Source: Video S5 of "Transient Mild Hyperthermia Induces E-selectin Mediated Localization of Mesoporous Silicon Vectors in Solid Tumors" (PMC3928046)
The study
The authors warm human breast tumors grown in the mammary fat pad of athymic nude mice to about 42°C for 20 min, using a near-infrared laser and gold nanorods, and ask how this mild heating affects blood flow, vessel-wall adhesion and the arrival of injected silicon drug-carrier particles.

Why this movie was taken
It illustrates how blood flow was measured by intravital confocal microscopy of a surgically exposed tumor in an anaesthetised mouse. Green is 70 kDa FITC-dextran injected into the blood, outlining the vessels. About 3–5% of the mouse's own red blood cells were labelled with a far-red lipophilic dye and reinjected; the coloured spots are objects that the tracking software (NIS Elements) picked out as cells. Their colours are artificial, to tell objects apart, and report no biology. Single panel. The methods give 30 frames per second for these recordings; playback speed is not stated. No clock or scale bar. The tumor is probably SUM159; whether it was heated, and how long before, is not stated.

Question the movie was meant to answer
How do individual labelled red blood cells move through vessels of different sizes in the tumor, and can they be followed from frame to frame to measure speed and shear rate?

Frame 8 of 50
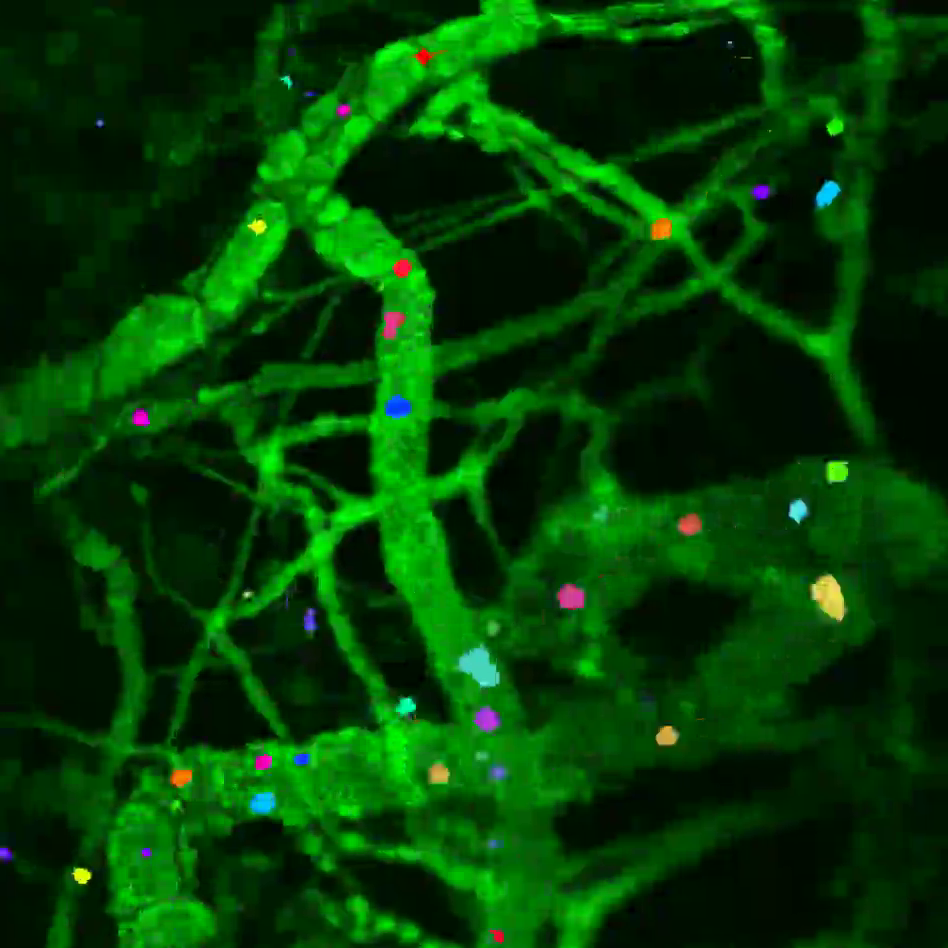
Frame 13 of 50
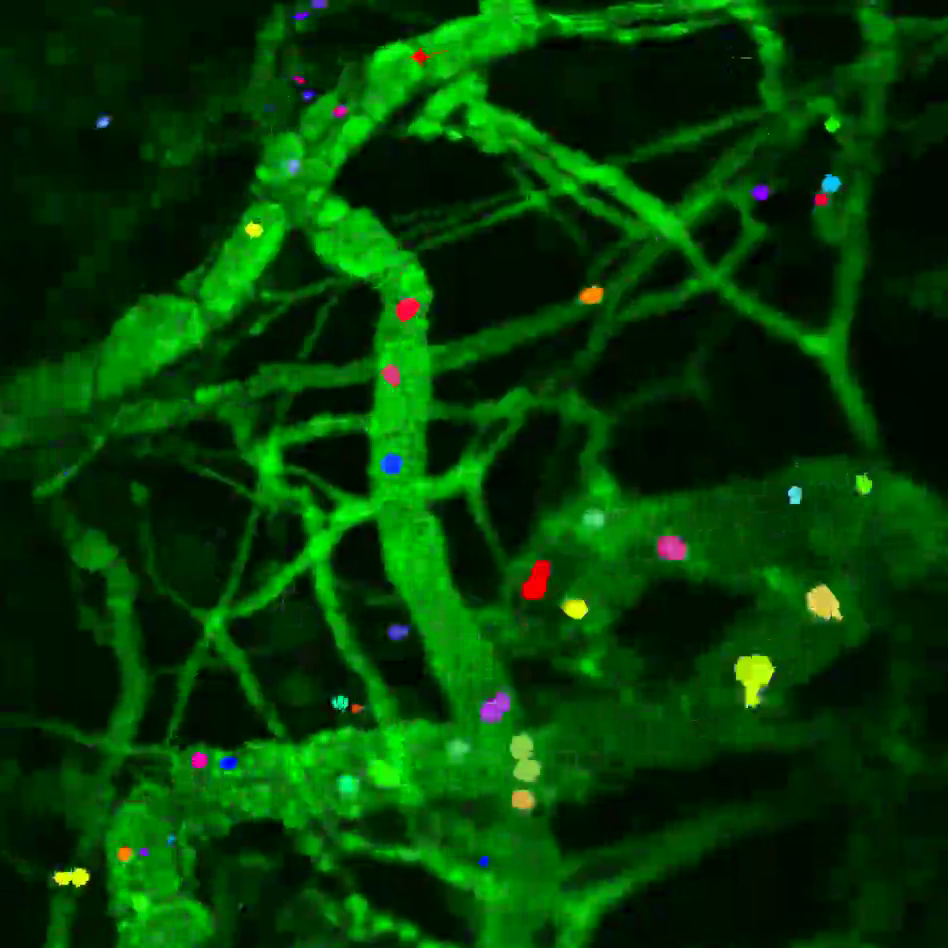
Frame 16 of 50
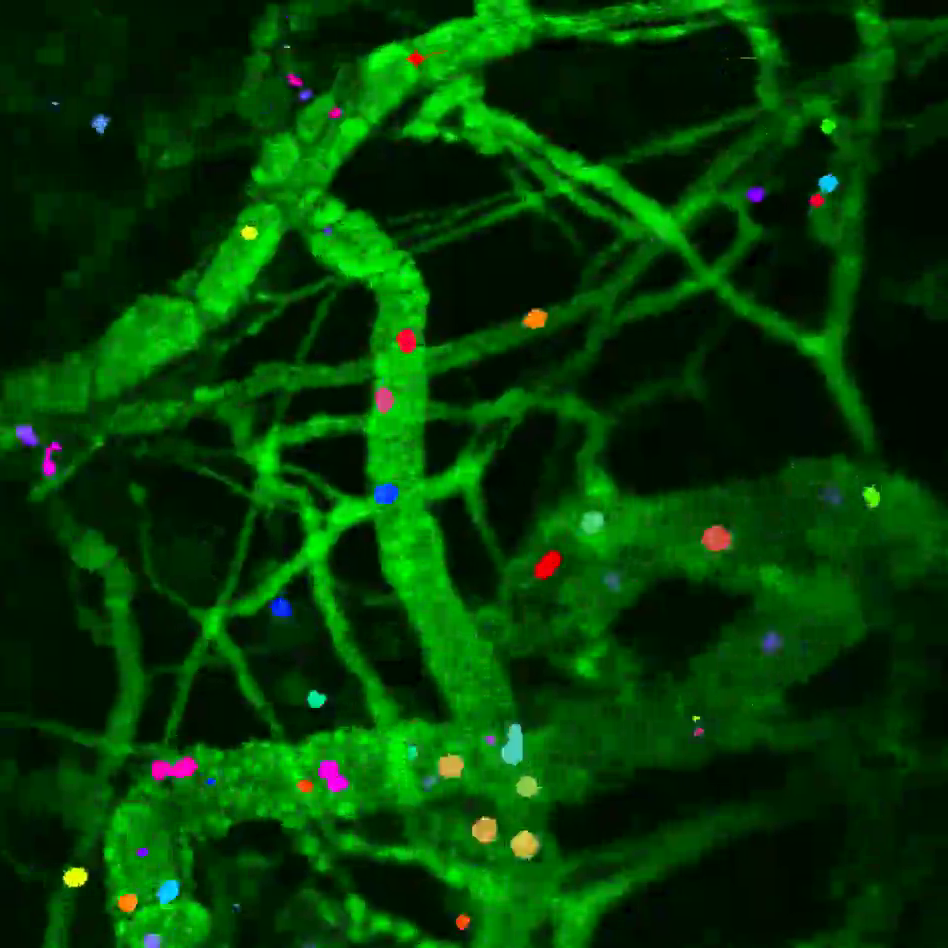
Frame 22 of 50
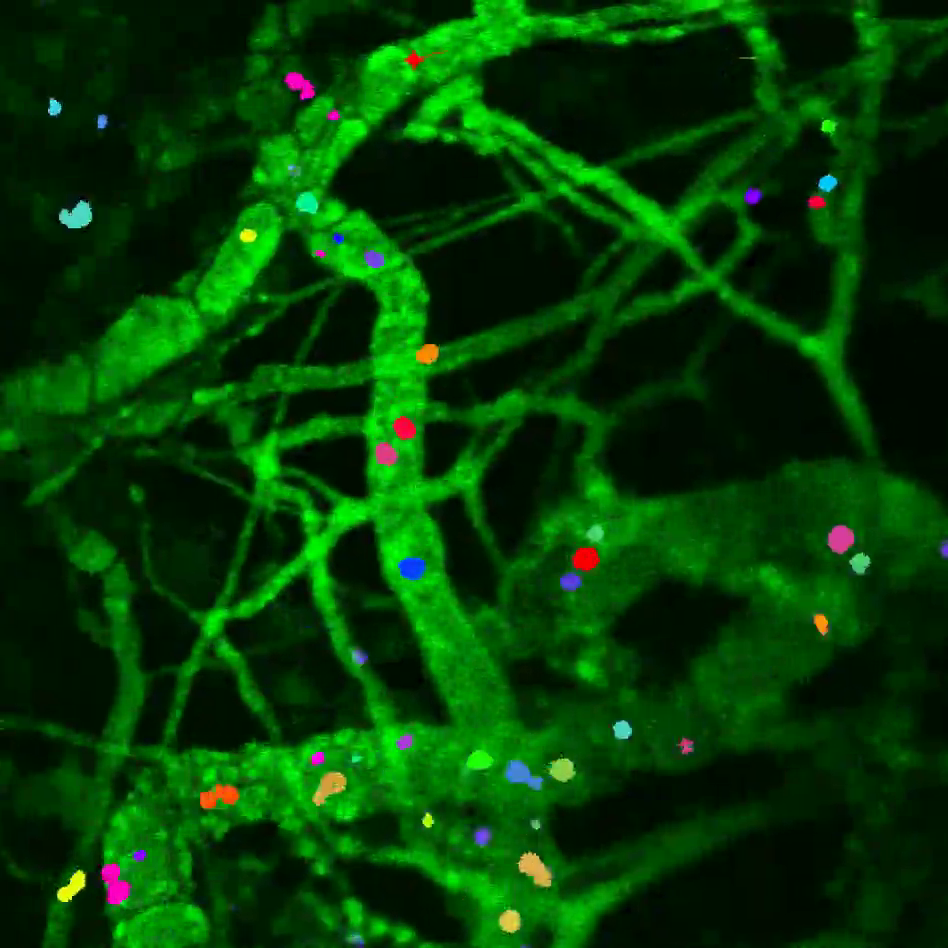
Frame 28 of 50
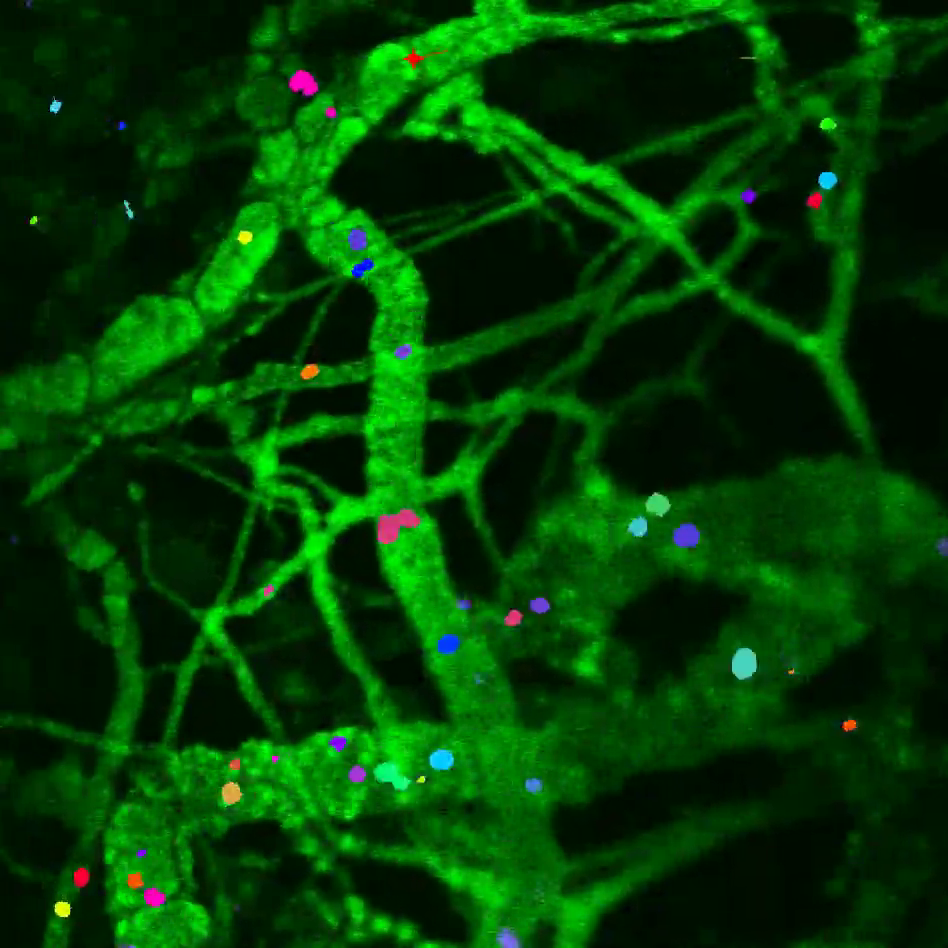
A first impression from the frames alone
A nearly arrested labelled object is released and accelerates into the stream. Seen: one object stays at nearly the same spot against the vessels from about frame 6 to 22, creeping by less than about a tenth of the speed of cells in mid-arm. Around frames 22-23 two other cells come up behind it. By frame 26 nothing remains at the old spot and a cell runs along the outer margin, gaining speed step by step to frame 31. Inference: this looks like transient arrest or very slow wall contact followed by detachment, perhaps helped by arriving cells. Transient adhesion would matter because the study concerns wall adhesion. Alternatives: a cell leaving a slow corner of the flow, or a cell rising through depth in a vessel seen end-on, which would look still in the plane before moving sideways.

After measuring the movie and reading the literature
Slow blood cell turns; no sudden release
A red blood cell that seemed stuck and then suddenly released in a tumor vessel was more likely drifting slowly through a turn and speeding up gradually, while the cell seen running ahead was a neighbour that had taken over its colour label.

Blood at a vessel entrance does not all travel at one speed: cells at the edge, or arriving from a small side vessel, creep until they join the main stream. The question was whether one red cell in this tumor vessel was held at the wall and then let go. The direct tests, raw dye intensity and a depth stack, do not exist in this movie, so what follows rests on tracks.

The slow cell is real. With tissue motion removed, it moves 15 px over frames 10 to 22, mostly 1 to 4.5 px per unique frame, against 24 to 33 px for a mid-arm cell. One frame in five is a repeat.

It is not still. It had been moving left since about frame 3, slowed, turned down, then right, and sped up gradually. A colour-blind tracker follows it from frame 3 to 37 into the main stream. So the first reader was right that a very slow cell later joins the flow, but not that it stopped or had gone by frame 26: it is at (622,536) then.

The cell that runs ahead is most likely a neighbour. A red-labelled cell came up from below, the blobs touched around frame 25, and the green label passed to it. Ignoring colour, smoothness of motion favours this (cost 1785 against 2955), but shortest distance does not decide (7897 against 7953). The alternative requires a fast cell to step backwards. The runner also slows after frame 25, from 28 to 14 px, so the described step-by-step gain is wrong for it.

Slowness follows position. Of 8 blind-tracked cells seen at the entrance, the 3 in the outer lanes made several steps below 10 px and the other 5 did not. Two of those 3 are followed into acceleration; the third, yellow, was lost when its label jumped to another cell. The outermost lane holds a single cell, so this gradient is suggestive only.

The likeliest account, inferred, is a slow edge or feeder stream, perhaps with movement in depth. The cause is untested, and weak wall contact or drag from the passing cell cannot be excluded. Video S4 gave no valid test.

The paper plots vessel-wise shear rates, never single tracks. The nearest work opened describes red cells lingering at bifurcations in living hamsters; a microfluidic study separates that from plain deceleration, which this track resembles. What remains is one ordinary example, and a caution that touching blobs can swap labels and fake an acceleration.

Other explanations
1. True transient wall arrest then detachment, about 7%. For: 1-3 px steps at the minimum. Against: slow drift throughout, steadily turning, graded departure. Five fixed-looking objects elsewhere moved 2-6 px net in 4 of 5 cases (14 px in the fifth, with merging blobs) over frames 8-30; A's 15 px over frames 10-22 is modest in comparison, so its turn and its motion before frame 8 carry the argument.

2. Knocked free by arriving cells, about 5%. For: A's rise at frames 22-23 coincides with R passing about 25 px away, so dragging along cannot be excluded. Against: no sudden step.

3. Cell rising through depth in an end-on vessel, about 20%, overlapping the main explanation. For: overlay area goes 130 (f5), 413 (f16), 233 (f22); a bright node is adjacent. Against: it moves in plane throughout, and static objects also changed area up to about twofold.

4. Rolling or weak wall contact, about 6%; cannot be separated from slow plasma flow here.

5. A really is the runner (one-frame exchange at f25-26), about 12%. This would restore a faster departure but not an arrest.

6. Tissue drift faking slowness: rejected; node shift of about 6 px or less over frames 8-23 was removed.

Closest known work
Nearest, opened in part: PMC13351919, red cells lingering, slowing and residing at bifurcations in a living hamster window. Same: a labelled red cell slow near a branch, then rejoining flow. Differs: diverging arterioles, normal tissue, many cells with statistics.

PMC11480766 (opened in part): microfluidic lingering; states that lingering is a cell-wall and cell-cell event at the apex and not simple deceleration with the flow. Our track looks like deceleration, but this cannot be proved.

PMC2033822 (abstract opening only): intermittent flow and stasis in tumor venules; whole-vessel behaviour.

PMC8636484 (abstract opening only): modelled low-velocity area at large-vessel bifurcations.

Left as new: only one example track in a tumor vessel, with no new principle.

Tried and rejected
- Area as focus readout: static objects vary too; not used as proof.
- Shortest-displacement identity test: a tie (7897 against 7953); a zone-wide frame-pair test at f25-26 was also near a tie (1523 against 1550). Reported as not supporting the reading.
- Yellow cell as a third slow-then-fast example: withdrawn, since its acceleration crosses a label jump.
- Violet cell as slow: its blind track dips only to 15 px, so not counted.
- Green object in frame 1 as an earlier point of A: not detected in frame 2, left open.
- S4 dwell map (179 spots) and linking: no positive control.
- Micrometres per second: no scale bar or clock.

